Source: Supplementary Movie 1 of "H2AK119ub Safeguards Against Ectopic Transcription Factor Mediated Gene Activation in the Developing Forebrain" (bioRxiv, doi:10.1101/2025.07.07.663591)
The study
The authors use mouse embryos, primary neural stem cells and embryonic stem cells (ESCs, E14TG2a line) carrying Ring1b I53A/I53A, a mutation that impairs RING1B's ability to ubiquitinate histone H2A. They compare these with Ring1b +/+ controls to test what the mark does as neural cells form.

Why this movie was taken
It is one of three movies of living cultures from the ESC differentiation experiment. ESCs were plated on gelatin without LIF in neural differentiation medium (B27 and N-2) and kept for up to 14 days without passaging. The file has no descriptive caption; the genotype is probably Ring1b I53A/I53A, but this is not stated for this movie, nor is the exact day (probably late in differentiation). Single greyscale panel, transmitted light (looks like phase contrast; the paper calls its still images bright-field), with no fluorescent marker. No clock or scale bar is visible; frame interval and scale are unknown.

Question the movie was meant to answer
What do the living cells in this differentiation culture look like, and how do they behave over the recording?

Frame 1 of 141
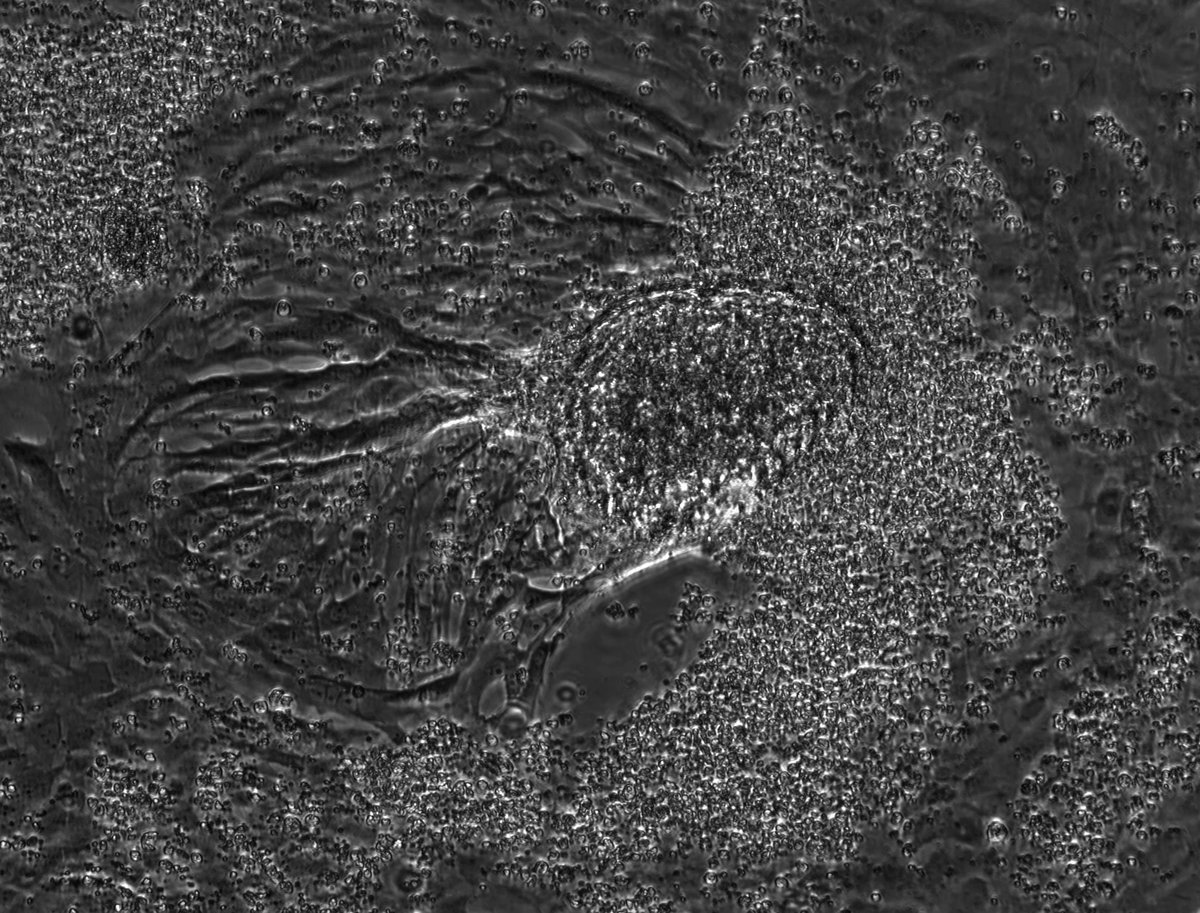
This culture descends from mouse embryonic stem cells pushed toward neural fate. Without LIF, pluripotency collapses, and in B27/N-2 medium many ESCs normally become neuroepithelial progenitors, then neurons and glia, though other lineages can appear. RING1B, a catalytic subunit of PRC1, places ubiquitin on H2A lysine 119 and helps keep genes of inappropriate lineages silent. I53A impairs that activity while leaving the protein able to serve structural roles, so the experiment asks whether the mark itself is needed for cells to adopt and hold neural identity. This culture is probably the mutant.

The cells have organised unevenly, as expected after long growth without passaging. They have piled into a dense, multilayered mound, too thick to resolve single cells. Beside it, elongated, flattened cells align in bundles that converge on the mound's edge, and a smooth concave margin borders a nearly cell-free gap; both suggest a sheet under tension, probably anchored at the mound. Small, rounded, refractile bodies carpet much of the rest, probably a mixture of dying cells, debris and loosely attached cells. I see no clear neurite network, but shape alone cannot assign fate: the bundled cells could be glial, mesenchymal or muscle-like. Whether they migrate, pull or contract needs later frames.

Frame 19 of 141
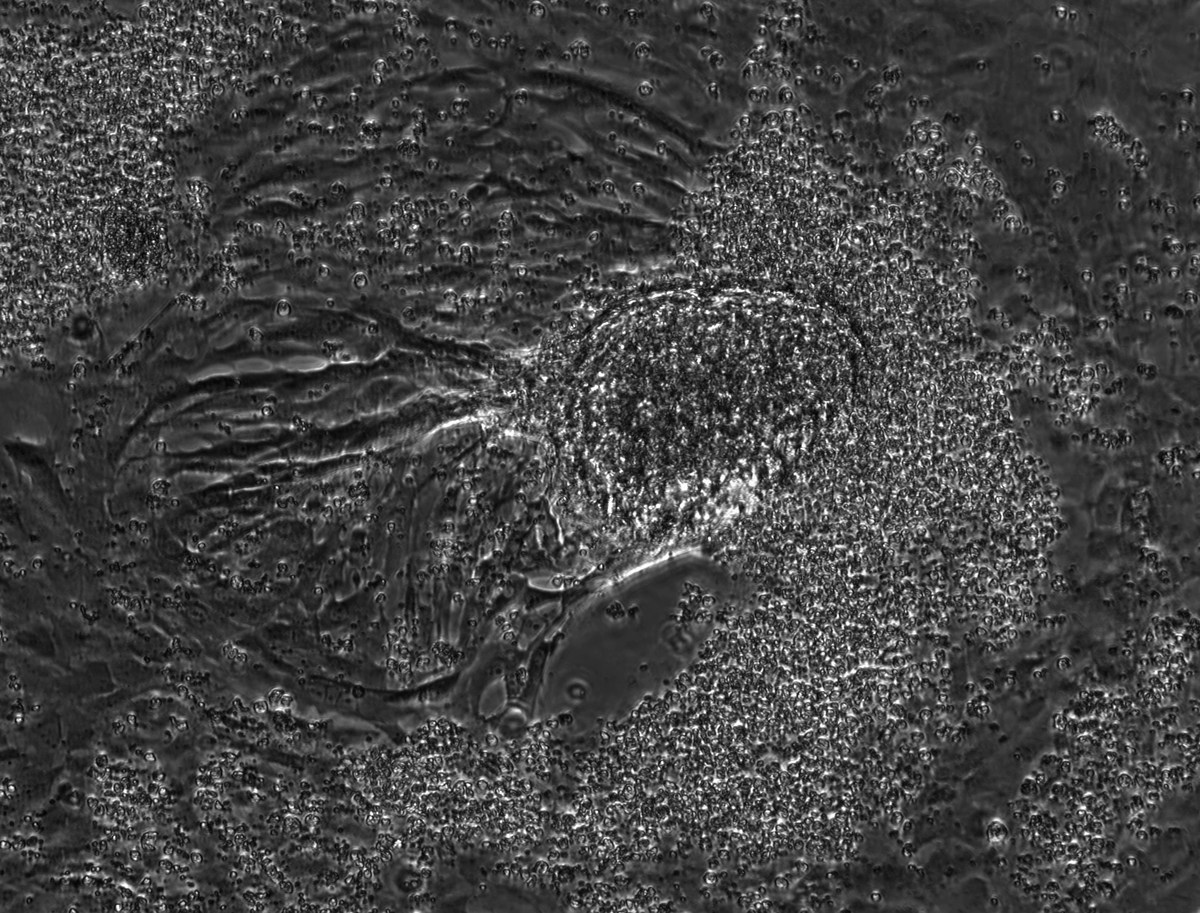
The culture holds its arrangement almost unchanged over this interval. The mound keeps its outline, the elongated cells stay aligned and joined to its edge, and the concave margin has not opened or closed the gap. No cell visibly divides, detaches or migrates. The most noticeable shift is in a few rounded bodies lying within the gap, which move slightly while the surrounding carpet stays put. Slow fluid movement or a small deformation of the tissue beneath could both do this, and still shapes cannot separate them.

This persistence fits a stable mechanical balance, in which bundled cells probably bear tension against their adhesions and the mound. It does not show that they are actively pulling. With the frame interval unknown, stillness may also mean only that too little time has passed for crawling or growth. Contractile cells would reveal themselves through repeated, coordinated displacement, and I cannot establish that here, so glial, mesenchymal and muscle-like identities all remain open.

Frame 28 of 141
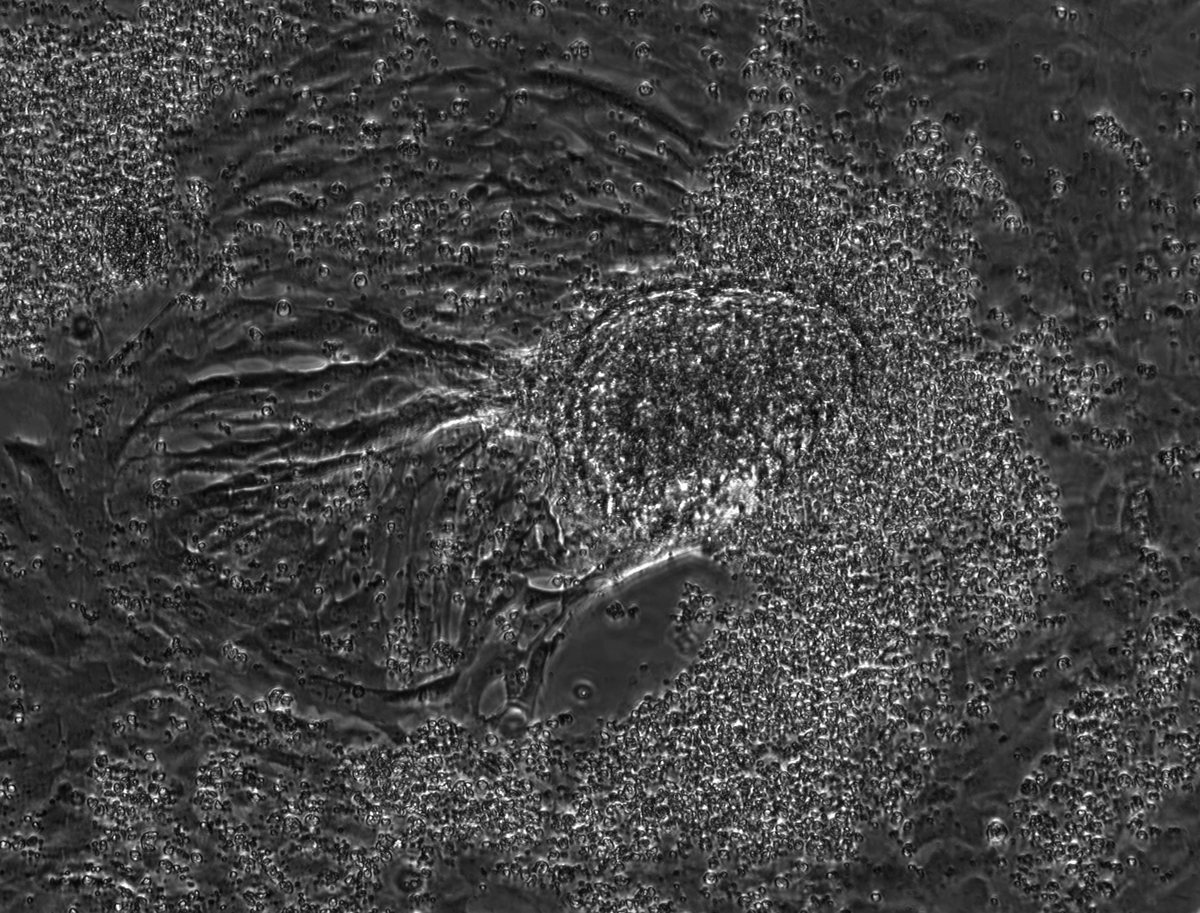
The tissue stays mechanically settled almost to the end of this interval. The mound, the converging bundles and the concave margin hold position from frame 19 to frame 27, so resting tension and adhesions probably remain balanced. In the last frame the texture of the mound and its junction softens slightly while distant cells stay crisp. That could be the first instant of a movement caught late in the exposure, but one faintly blurred frame does not establish it.

The out-of-focus bodies in the gap drift slowly and gradually in one direction, while clumps sitting on the floor of the gap do not move. Being out of focus, the drifting bodies probably float above the cells, so weak flow of the medium explains them better than a deformation of the tissue. If cells here are contractile, the attached tissue itself must move, and it has not clearly done so. A muscle-like identity remains only a possibility, and no cell visibly divides, migrates or extends a process.

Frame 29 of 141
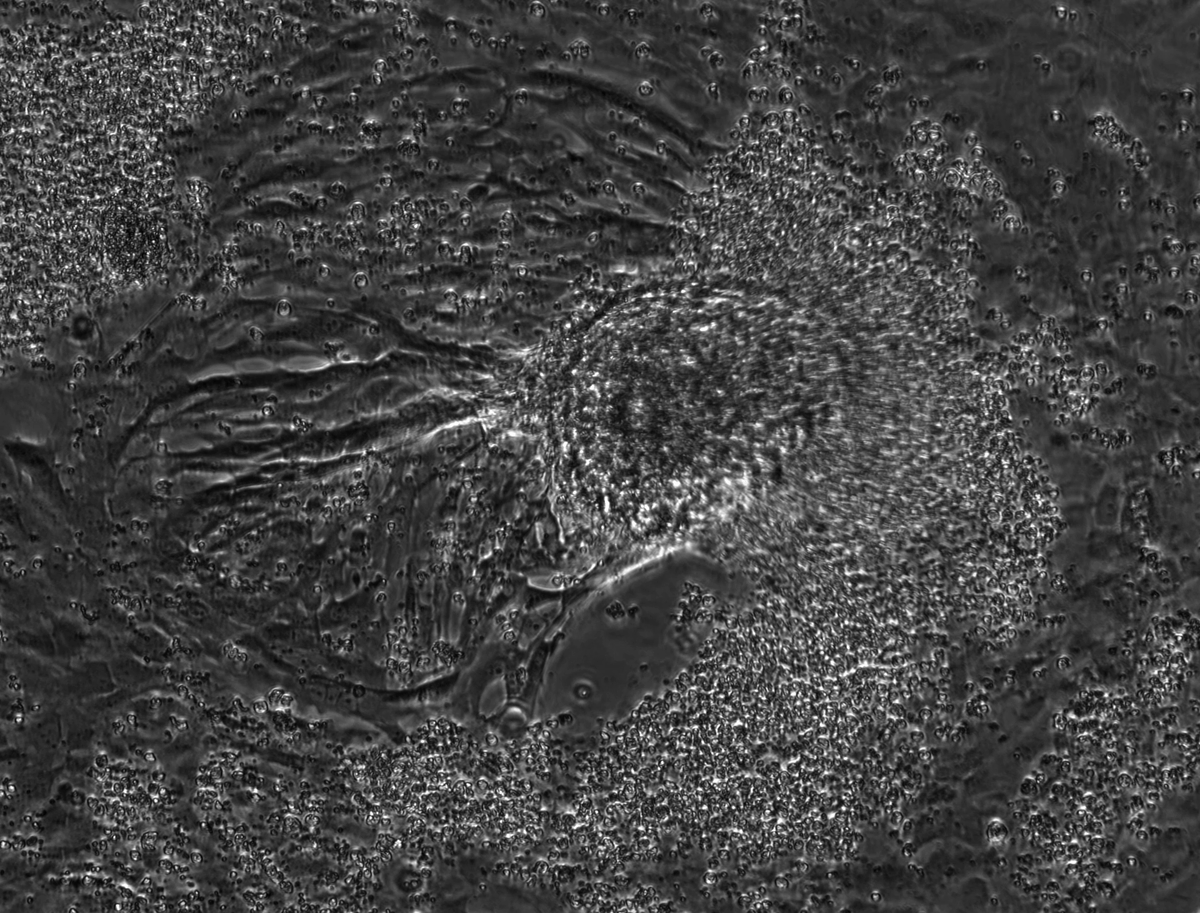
The tissue has abruptly contracted, the first clear sign of active force in this culture. In a single frame step the mound's far side is drawn toward the point where the bundles converge, the tip of the concave margin shifts the same way, and the neighbouring carpet smears into streaks pointing toward the mound, because it moved during the exposure. The elongated cells next to the mound move the opposite way, toward it, by a smaller amount. Tissue therefore closes in from both sides, and it shortens most at the mound's bundle-facing edge, where contractile cells probably lie. Some elongated cells well away from the mound are displaced too, although a nearly still belt separates them from it, so they may contract themselves. Distant cells stay put, so neither a stage jolt nor bulk fluid flow explains this.

Such speed and coordination suggest myosin pulling on actin in coupled muscle-like cells, probably triggered by a calcium rise. Sudden release of stored tension is the main alternative; relaxation and repetition would favour muscle. If these are muscle cells, some cells have left the neural path. In another ESC study, loss of the PRC1 subunit RYBP lowered H2AK119ub and derepressed muscle-related genes during neural differentiation (PMC10630410), but this movie alone cannot show that link.

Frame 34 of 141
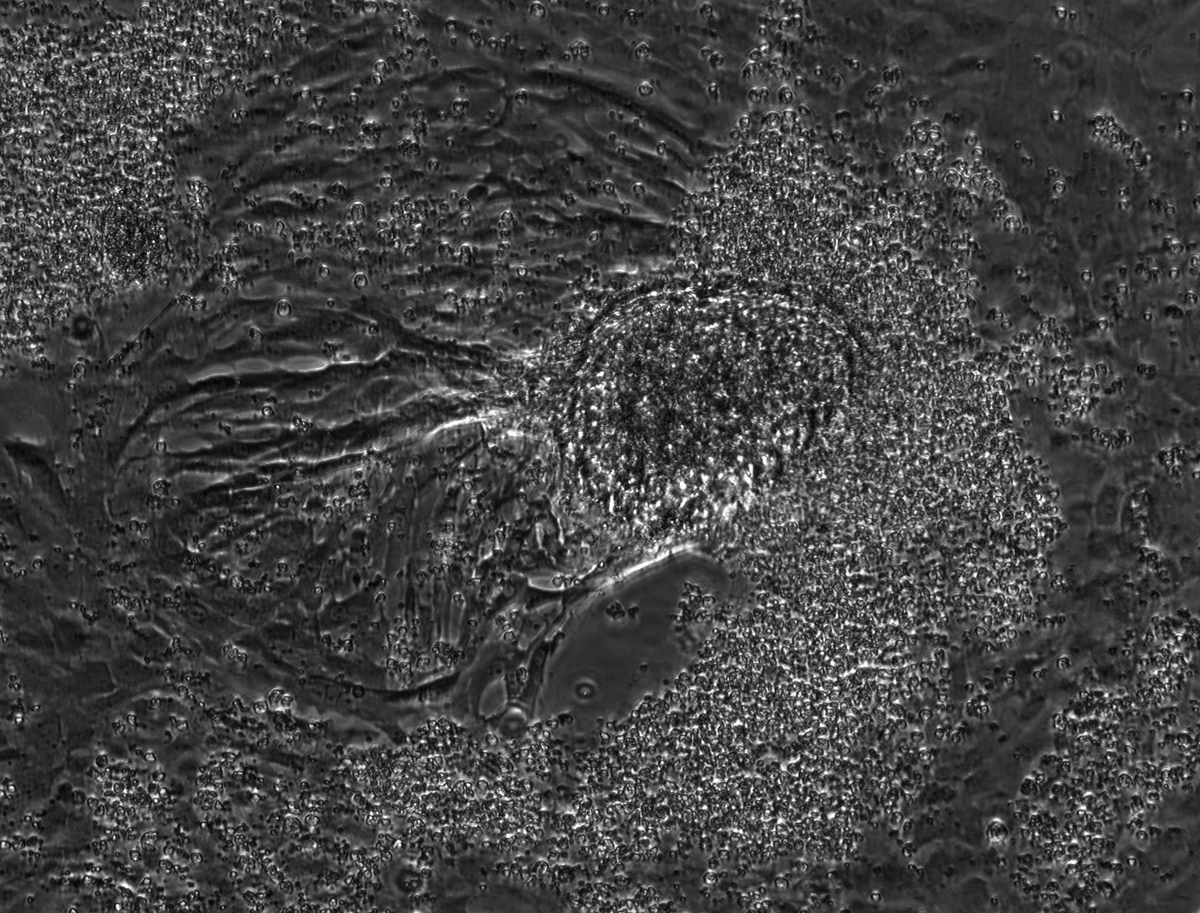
The tissue completes its pull within one more frame and then relaxes almost at once, so this interval holds a whole twitch and most of its recovery. The streaks in the carpet vanish at frame 30, when the far rim stands about 2 to 3% of the mound's length inward of rest. It holds for roughly one frame, then moves back outward, with about two-thirds of its displacement recovered by frame 34. The elongated cells beside the mound slide back as well, and no bare gap or tear opens. Sudden release of stored tension would not readily produce this return, so active contraction gains support: probably calcium is being cleared, myosin is letting go of actin, and stretched matrix is pulling the tissue back.

The mound does not recover evenly. Its bundle-facing edge lets go first and swings slightly past its resting position, away from the bundles, while the far rim is still drawn in. The body of the mound is therefore still shortened after the junction has released. Either contraction begins at the junction and spreads outward through the mound, or cells within the mound relax later. Both place at least some contractile cells inside it. Non-muscle actomyosin could relax too; a second contraction would be the decisive support for muscle.

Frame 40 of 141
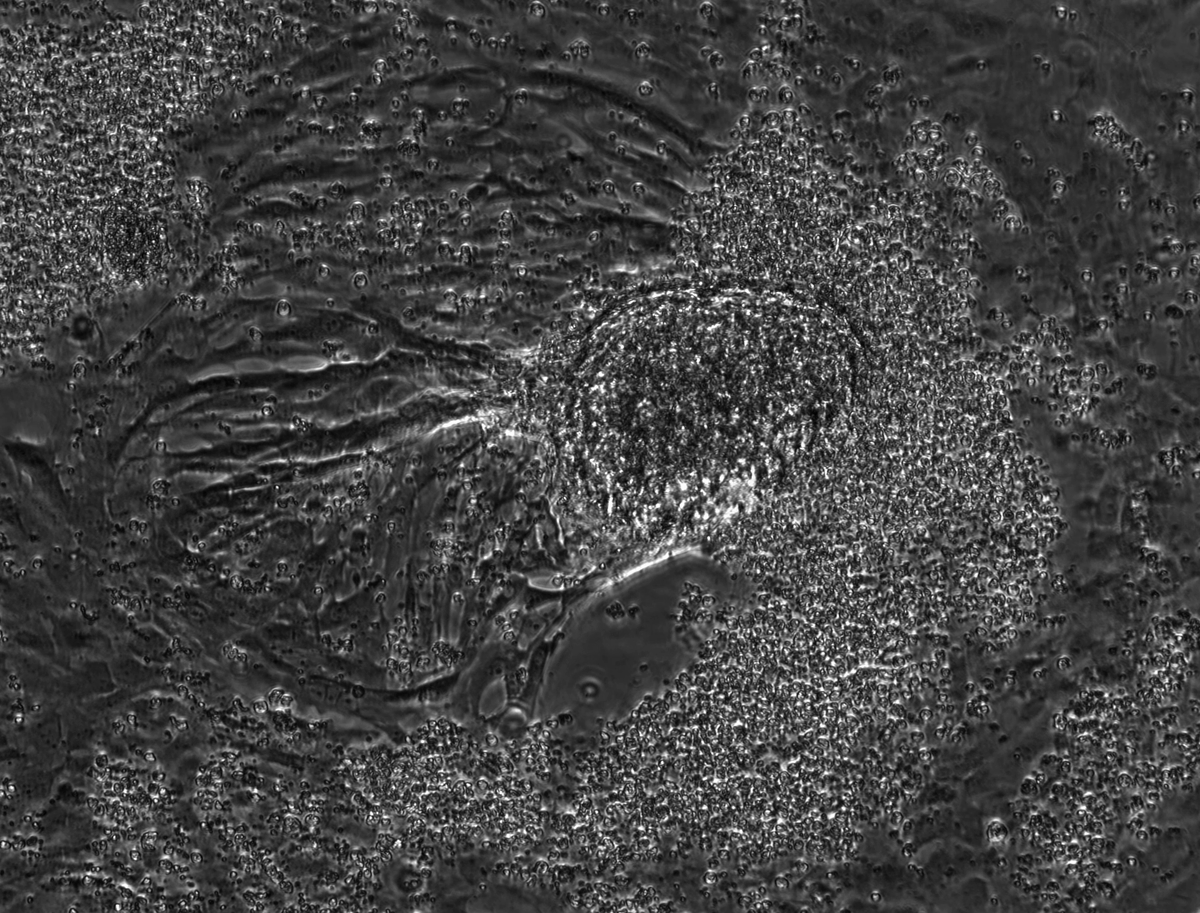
The tissue completes most of its remaining recoil, quickly at first and then as a slow tail. The far rim goes from about two-thirds recovered at frame 34 to almost nine-tenths by frame 36, then only creeps, and stands within a few percent of rest by frame 40. The tip of the concave margin follows in step with the rim. The mound's bundle-facing edge, which had swung past rest, returns toward the bundles while the rim still moves away from them. The mound is therefore lengthening along its axis, not merely sliding.

This two-part recovery fits active force that falls rapidly, probably as calcium is cleared and cross-bridges detach, followed by a slower viscoelastic settling of matrix and neighbouring cells. Relaxation is slower than the pull, which took one to two frames, but only by a few frames for most of its extent. Non-muscle actomyosin could also relax, though a complete pull and return of this brevity favours muscle-like cells. A second contraction has not appeared, so muscle identity, and any link to lost H2AK119ub, stays unproven.

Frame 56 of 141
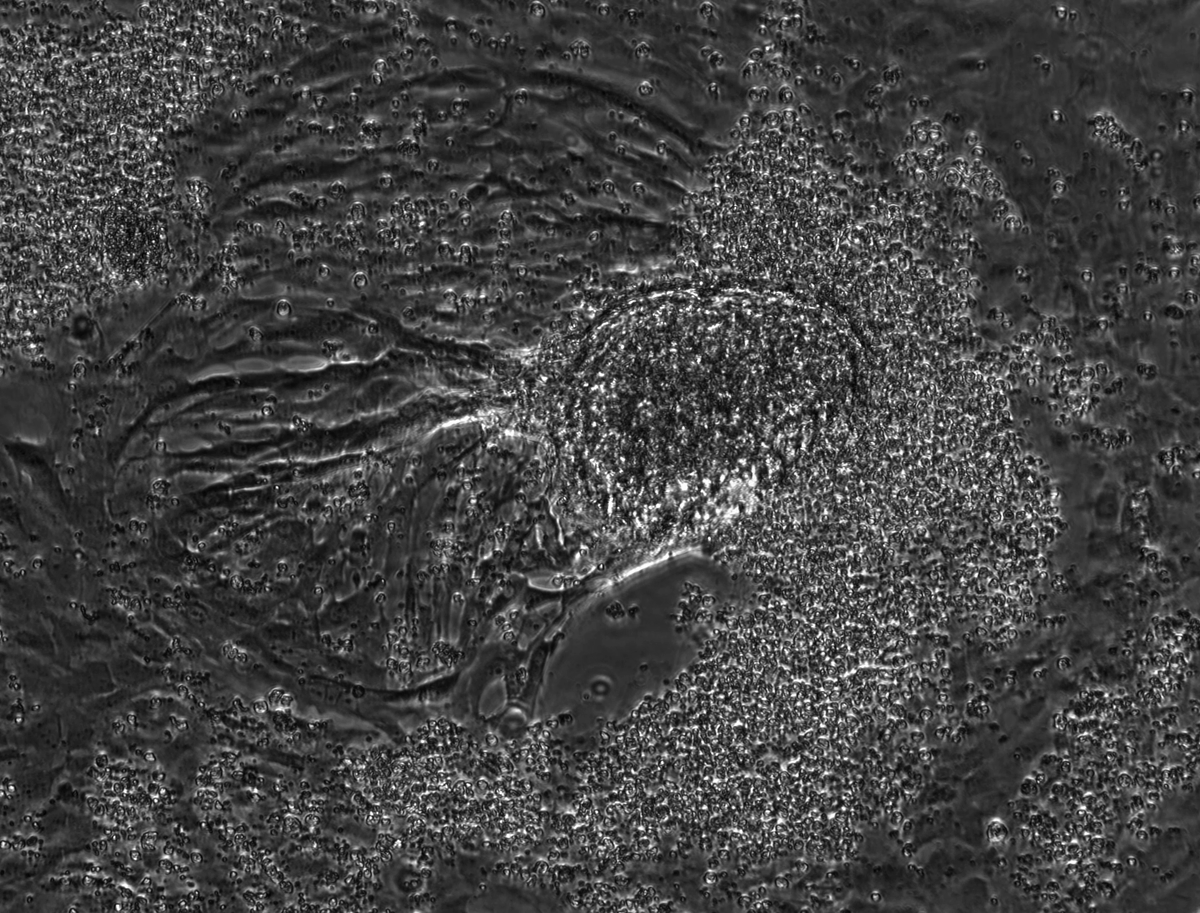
The mound has largely stopped re-lengthening and settled into another quiet phase. Its far rim completes only a last trace of recoil, and the converging bundles and the tip of the concave margin hold their positions within the flicker. Probably most contractile force has decayed, leaving stretched matrix, cell adhesions and resting tension in balance. This pause could be a refractory or silent period before another trigger, but low-level myosin activity could also hold the tissue here.

One out-of-focus body in the gap keeps drifting slowly and steadily, although the margin beside it is still. It drifted the same way before the contraction, so it is probably loose and carried by weak fluid flow, and it reports nothing about the tissue. No second contraction has appeared, so rhythmic, muscle-like activity is still undemonstrated.

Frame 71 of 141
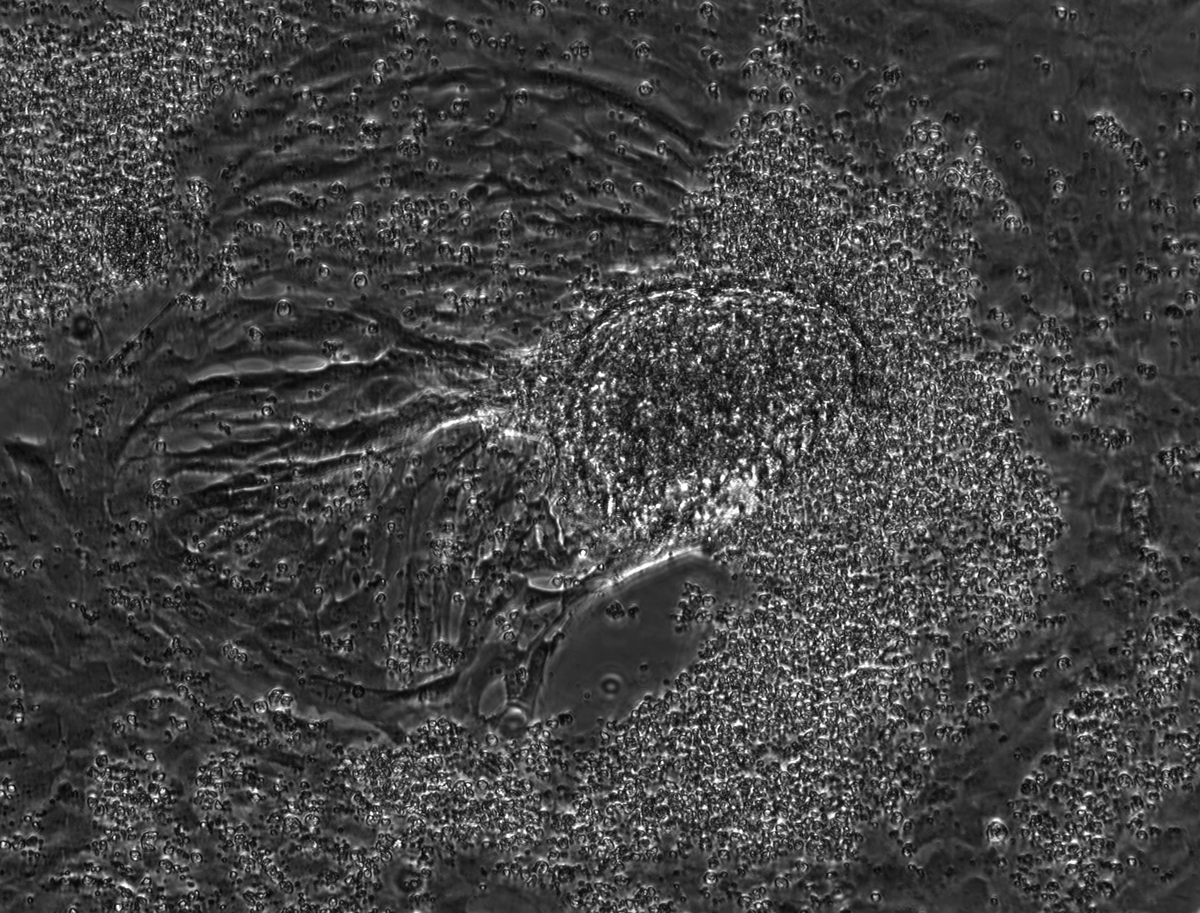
The mound stays at rest, with no second contraction and no further re-lengthening that I can separate from flicker. Its rim, the convergence of the bundles and the concave margin all hold position, so contractile force and the elastic pull of matrix and neighbouring cells probably remain balanced. The loose rounded body in the gap keeps creeping the same way beside a motionless margin, which strengthens the reading that weak fluid flow carries it.

The quiet does constrain timing: 42 frames have passed since the shortening began, longer than the 28 frames without a comparable contraction before it. If the tissue fires regularly, its period must exceed 42 frames. Sporadic twitching, a slow pacemaker or a one-off actomyosin contraction all fit equally well, and without the frame interval I cannot compare this with the beating rates known for ESC-derived cardiomyocytes or with skeletal-muscle twitching. No cell visibly divides, migrates or extends a process.

